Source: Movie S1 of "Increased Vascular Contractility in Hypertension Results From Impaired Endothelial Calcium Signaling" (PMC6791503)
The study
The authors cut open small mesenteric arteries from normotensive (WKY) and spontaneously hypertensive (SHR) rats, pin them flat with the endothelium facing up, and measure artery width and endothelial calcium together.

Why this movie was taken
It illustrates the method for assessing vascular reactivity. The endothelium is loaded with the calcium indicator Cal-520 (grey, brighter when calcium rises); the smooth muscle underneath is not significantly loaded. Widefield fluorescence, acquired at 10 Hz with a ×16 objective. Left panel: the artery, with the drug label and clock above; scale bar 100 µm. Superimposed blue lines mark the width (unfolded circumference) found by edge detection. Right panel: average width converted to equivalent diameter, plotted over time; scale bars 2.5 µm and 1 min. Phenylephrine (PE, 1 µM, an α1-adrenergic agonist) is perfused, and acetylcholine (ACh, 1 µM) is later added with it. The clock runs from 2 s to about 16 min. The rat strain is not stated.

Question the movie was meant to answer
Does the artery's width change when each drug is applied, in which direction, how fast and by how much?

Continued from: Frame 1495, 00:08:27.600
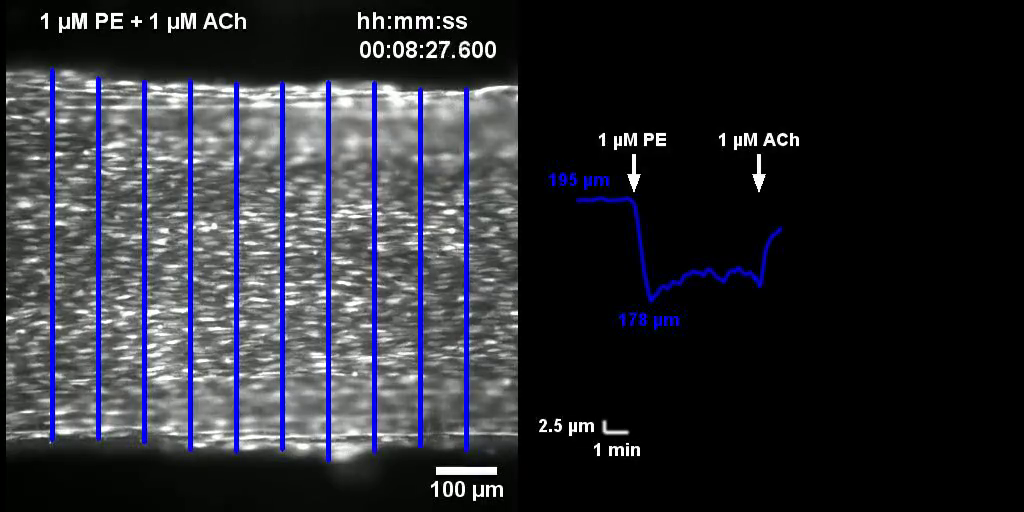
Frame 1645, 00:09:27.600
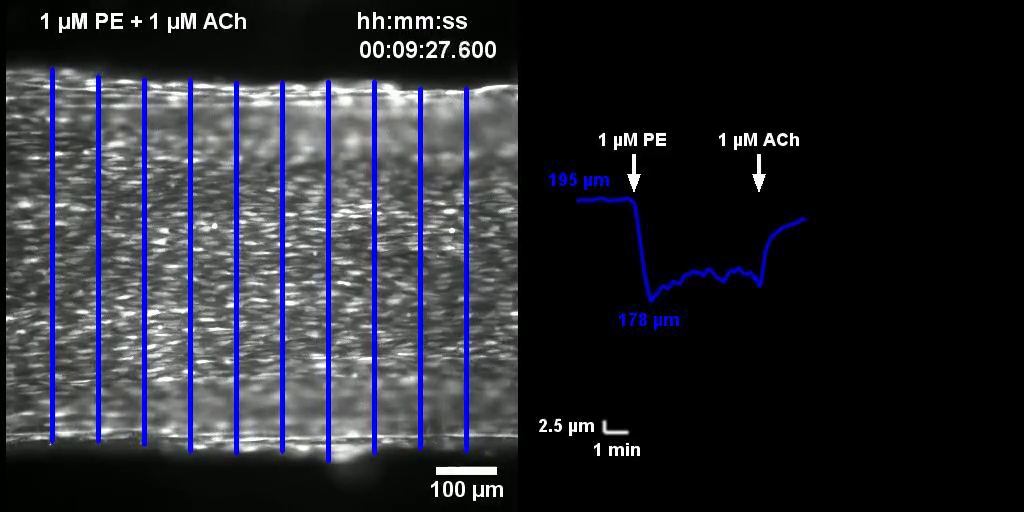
The smooth muscle creeps toward its resting length while phenylephrine remains labelled. Plotted diameter rises only another 1.5 to 2 µm in a minute, to almost 192 µm, far slower than the initial dilation; nearly 80% of the tone present before dilation is gone by this measure, and about 90% by the spacing of cells across the vessel. A small constriction persists either way, 1.5 to 3 µm, so the endothelium's opposing signals have not fully cancelled the α1-driven contraction, though relaxation has not stopped.

Endothelial calcium is falling. In mid-sheet, where focus stays steady, the same cells remain recognizable in Cal-520, but their shared elevation above rest drops from about nine-tenths to under three-quarters of its peak in one minute. Bleaching probably contributes only a little, because the signal lost about 2% per minute or less before acetylcholine and loses about 9% now. Calcium extrusion and reuptake are probably overtaking a declining entry phase, perhaps with muscarinic desensitization. The muscle keeps relaxing as the signal falls, so dilation does not require calcium to stay at its early peak. Lower sustained calcium could keep nitric oxide or hyperpolarization going, while slow myosin dephosphorylation or cGMP-dependent calcium desensitization may account for the creep.

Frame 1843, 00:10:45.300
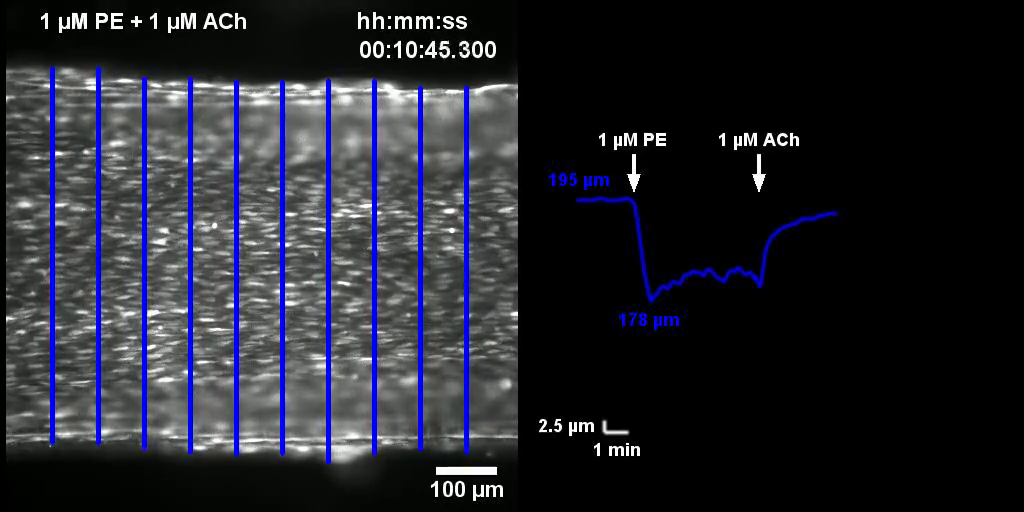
The smooth muscle is nearing a new balance under both drugs. Plotted diameter gains only about 1 µm in 78 s, reaching 192.5 to 193 µm, roughly half the previous rate of creep. By the plot about 85% of the tone present before dilation is gone, leaving a little over 2 µm of constriction. The cells across the vessel are already within about 0.3% of their resting spacing, and edge detection alternates between two tissue boundaries at one position, so the true remaining constriction may be well under 1 µm. The slowing fits α1-driven contraction being almost, or nearly completely, offset by endothelial signals.

The endothelium's calcium signal keeps falling while the muscle stays relaxed. With focus steady, the same mid-sheet cells and strings stay recognizable in Cal-520, but their elevation above rest drops from under three-quarters to about half of its peak, with no new recruitment wave. The loss is several times faster per minute than before acetylcholine, so bleaching is unlikely to explain most of it; extrusion and reuptake are probably exceeding calcium entry. Dilation does not weaken in step, so half the early calcium signal is enough to maintain nitric oxide or hyperpolarization, or relaxation outlasts the calcium; width cannot distinguish these.

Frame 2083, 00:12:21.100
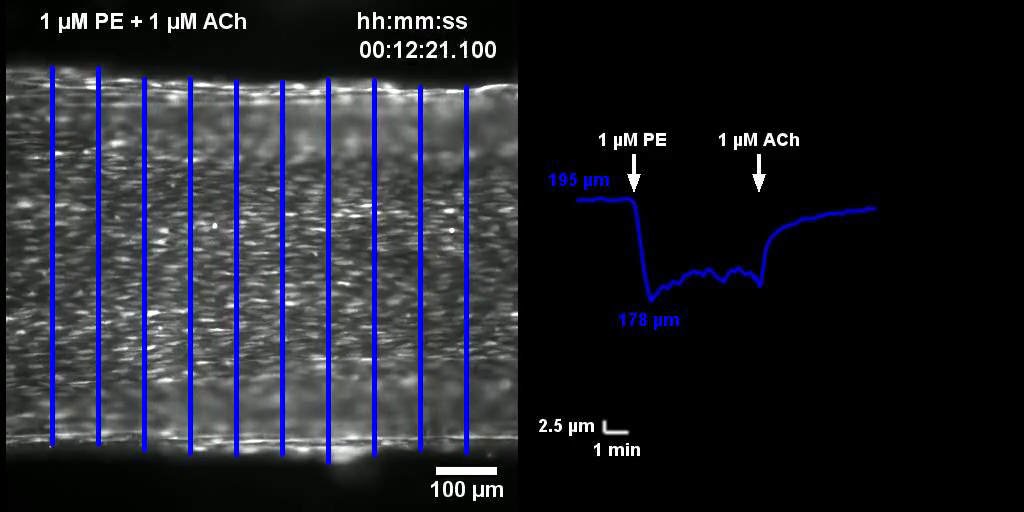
The smooth muscle has almost reached balance under both drugs, with nearly all of phenylephrine's constriction now offset. Plotted diameter creeps up only about 0.7 µm in 96 s, to roughly 193.5 µm, about half the previous rate, and the cut edges barely move. About 90% of the tone present before acetylcholine is gone by this measure. The remaining 1.5 µm may not be muscle tone at all: endothelial cells across the vessel have regained their resting spacing to within about 0.1%, so the gap probably lies largely in where the edges are detected.

Endothelial calcium shows no new wave or clear cell-to-cell turnover. With focus steady, the same mid-sheet cells and strings remain in Cal-520, but their elevation above rest falls from about half to a little over a third of its peak, mostly through declining calcium, since bleaching was much slower before the drug. Dilation is nevertheless maintained and even completed during this fall, without any sign of constriction returning. Whatever signal remains, probably nitric oxide, hyperpolarization or both, still suffices, unless phenylephrine's own drive has also weakened; the movie has no control for that.

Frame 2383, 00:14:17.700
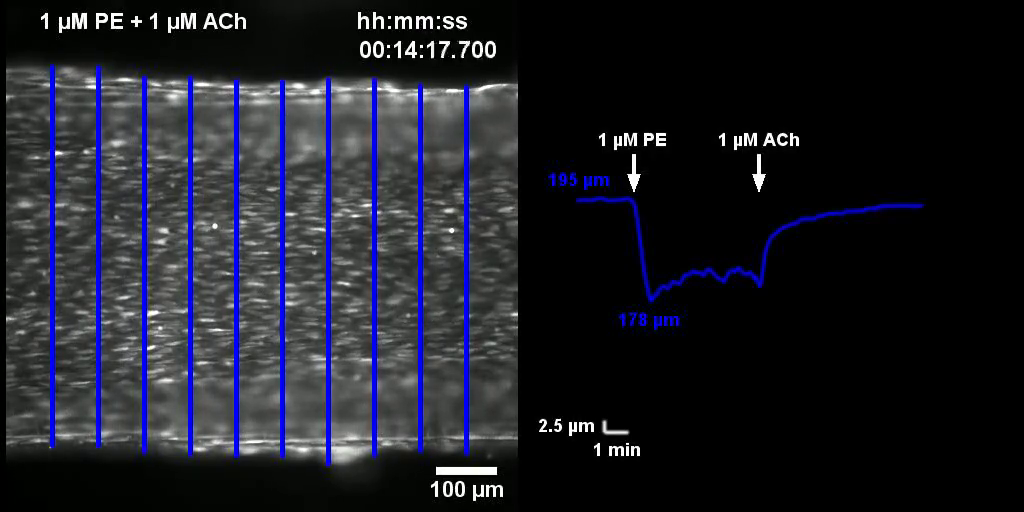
The smooth muscle has reached a steady balance under both drugs. Plotted diameter gains about 0.5 µm, nearly all of it in the first half minute, then is flat near 194 µm for about 90 s. About 93% of the tone present before dilation is gone by this measure, and the cells across the vessel sit at, or a few tenths of a percent beyond, their resting spacing. A trace of α1-driven contraction is therefore no longer detectable. Low myosin phosphorylation probably now matches the little force left, with no slow fluctuations in tone like those under phenylephrine alone.

The endothelium shows no new calcium wave, and its signal is approaching rest. The same mid-sheet cells and strings remain identifiable in steady focus, but their Cal-520 elevation has about halved again, to roughly a fifth of its peak, faster than the pre-drug loss of signal would predict from bleaching. Dilation does not fade with it, so either low sustained calcium still drives enough nitric oxide or hyperpolarization, or relaxation outlasts the calcium signal, or phenylephrine's own drive has weakened through desensitization. Without a phenylephrine-only control at this time, the movie cannot separate these.

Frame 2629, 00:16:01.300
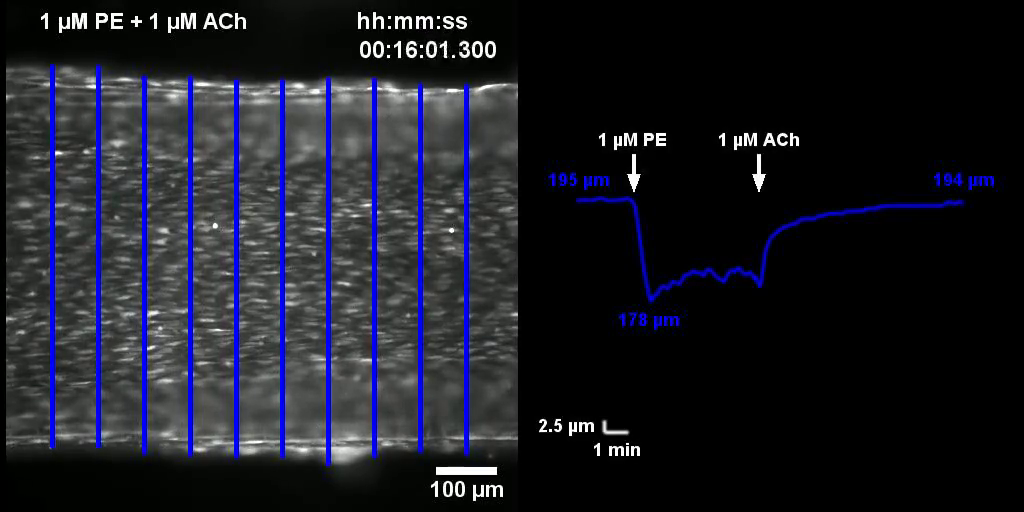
The artery stays relaxed under both drugs, and the smooth muscle has stopped visibly relaxing further. Diameter is flat near 194 µm until after 15:09, rises by about 0.5 µm by 15:27, then levels off. That step is no larger than the resting wander, and the cells across the vessel do not shift with it, so it may be edge-detection error. The movie's own final label is 194 µm.

Endothelial cells show no new calcium wave. The same mid-sheet cells remain identifiable in Cal-520, but only about a tenth of the acetylcholine-evoked elevation is left, so calcium has probably returned almost to rest, with bleaching a minor contributor.

Overall, phenylephrine narrowed the artery by 17 µm (9%) within about 45 s, then about a quarter of that faded. Acetylcholine raised endothelial calcium a few seconds before the muscle relaxed, quickly at first and then over minutes, removing over 90% of the remaining tone. Dilation persisted while the calcium signal fell almost to rest. The order supports endothelium-dependent dilation; separating nitric oxide from hyperpolarization would need blockers, and phenylephrine desensitization a time control.

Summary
Smooth muscle sets this opened artery's width, and the endothelium above it can oppose contraction. At rest, equivalent diameter held near 195 µm for over two minutes, with occasional brief calcium flares in single endothelial cells. Phenylephrine, acting on muscle α1 receptors, began shortening one end within about 5 s of its label and the whole vessel within about 15 s. Diameter reached 178 µm around 3:00, recovered to about 183 µm by 4:45, then fluctuated slowly without any sheet-wide endothelial calcium rise.

Acetylcholine, labelled by 7:27, raised Cal-520 in the first few cells by 7:29, a few dozen scattered cells by 7:31 and about two-thirds of the sheet by 7:37. The muscle began relaxing between 7:33 and 7:37, shown by cells spreading apart across the vessel; the plotted trace turned up by 7:39, from about 180 to 181 µm. The plot reached 186 µm by 7:49, 190 µm by 8:27 and almost 192 µm by 9:27, then crept to 194 µm by the end, with phenylephrine still labelled. Most responding cells stayed active together through the onset, and their calcium then declined steadily almost to rest. Nitric oxide, hyperpolarization or both probably carried the signal to the muscle; neither is visible here. In other rat mesenteric arteries, acetylcholine relaxation is mainly nitric oxide-dependent and is inhibited by buffering endothelial calcium (PMC7538703).

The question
Yes, width changes with each drug, and the movie answers this clearly for this one artery. Phenylephrine narrows it by 17 µm (about 9%) within about 45 s of onset; compare 0:02, 2:31, 2:45 and the trough labelled on the trace. Acetylcholine with phenylephrine widens it by 13 to 14 µm, over 90% of the remaining tone. Widening begins about 4 to 6 s after the first clear calcium rises and peaks near 1 µm per second; two-thirds of the tone is gone from the plot by 8:27, about 80% by cell spacing, with slow creep afterward. The plot lags the tissue during dilation because some edge lines jump; cells regain their resting spacing by about 12:21. Attribution is less complete: without a phenylephrine-only time control, fading constriction could contribute to the late creep, though not plausibly to the abrupt reversal after 7:33.

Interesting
1. Endothelial cells respond to acetylcholine in scattered clusters that fill in without a single wavefront. In other arteries, cells of similar sensitivity cluster and pass calcium signals to neighbours (PMC4836367); either could act here. I am confident of the pattern, unsure of the cause. Repeated doses would show whether the same cells lead; gap-junction block and receptor staining would separate the explanations.

2. Dilation persists, and even completes, while the Cal-520 rise falls to half its peak by 10:45 and about a tenth by 16:01. Low sustained calcium may suffice, or relaxation may outlast the early signal. Confidence that calcium falls is fairly high, because signal loss before the drug was several times slower than this decline; phenylephrine desensitization could still contribute to the dilation. A ratiometric indicator, acetylcholine washout, nitric oxide synthase and KCa channel blockers, and a phenylephrine-only control would test this.

3. Phenylephrine constriction partly fades, then dips twice by about 2 µm, and at least five endothelial cells flare as the first dip reverses. This could reflect muscle desensitization, slow tone oscillations, or feedback from muscle to endothelium. The fade and dips are clear; rhythmicity is not, and one such coincidence may be chance. Longer recordings with and without endothelium, using smooth-muscle calcium imaging, would help.

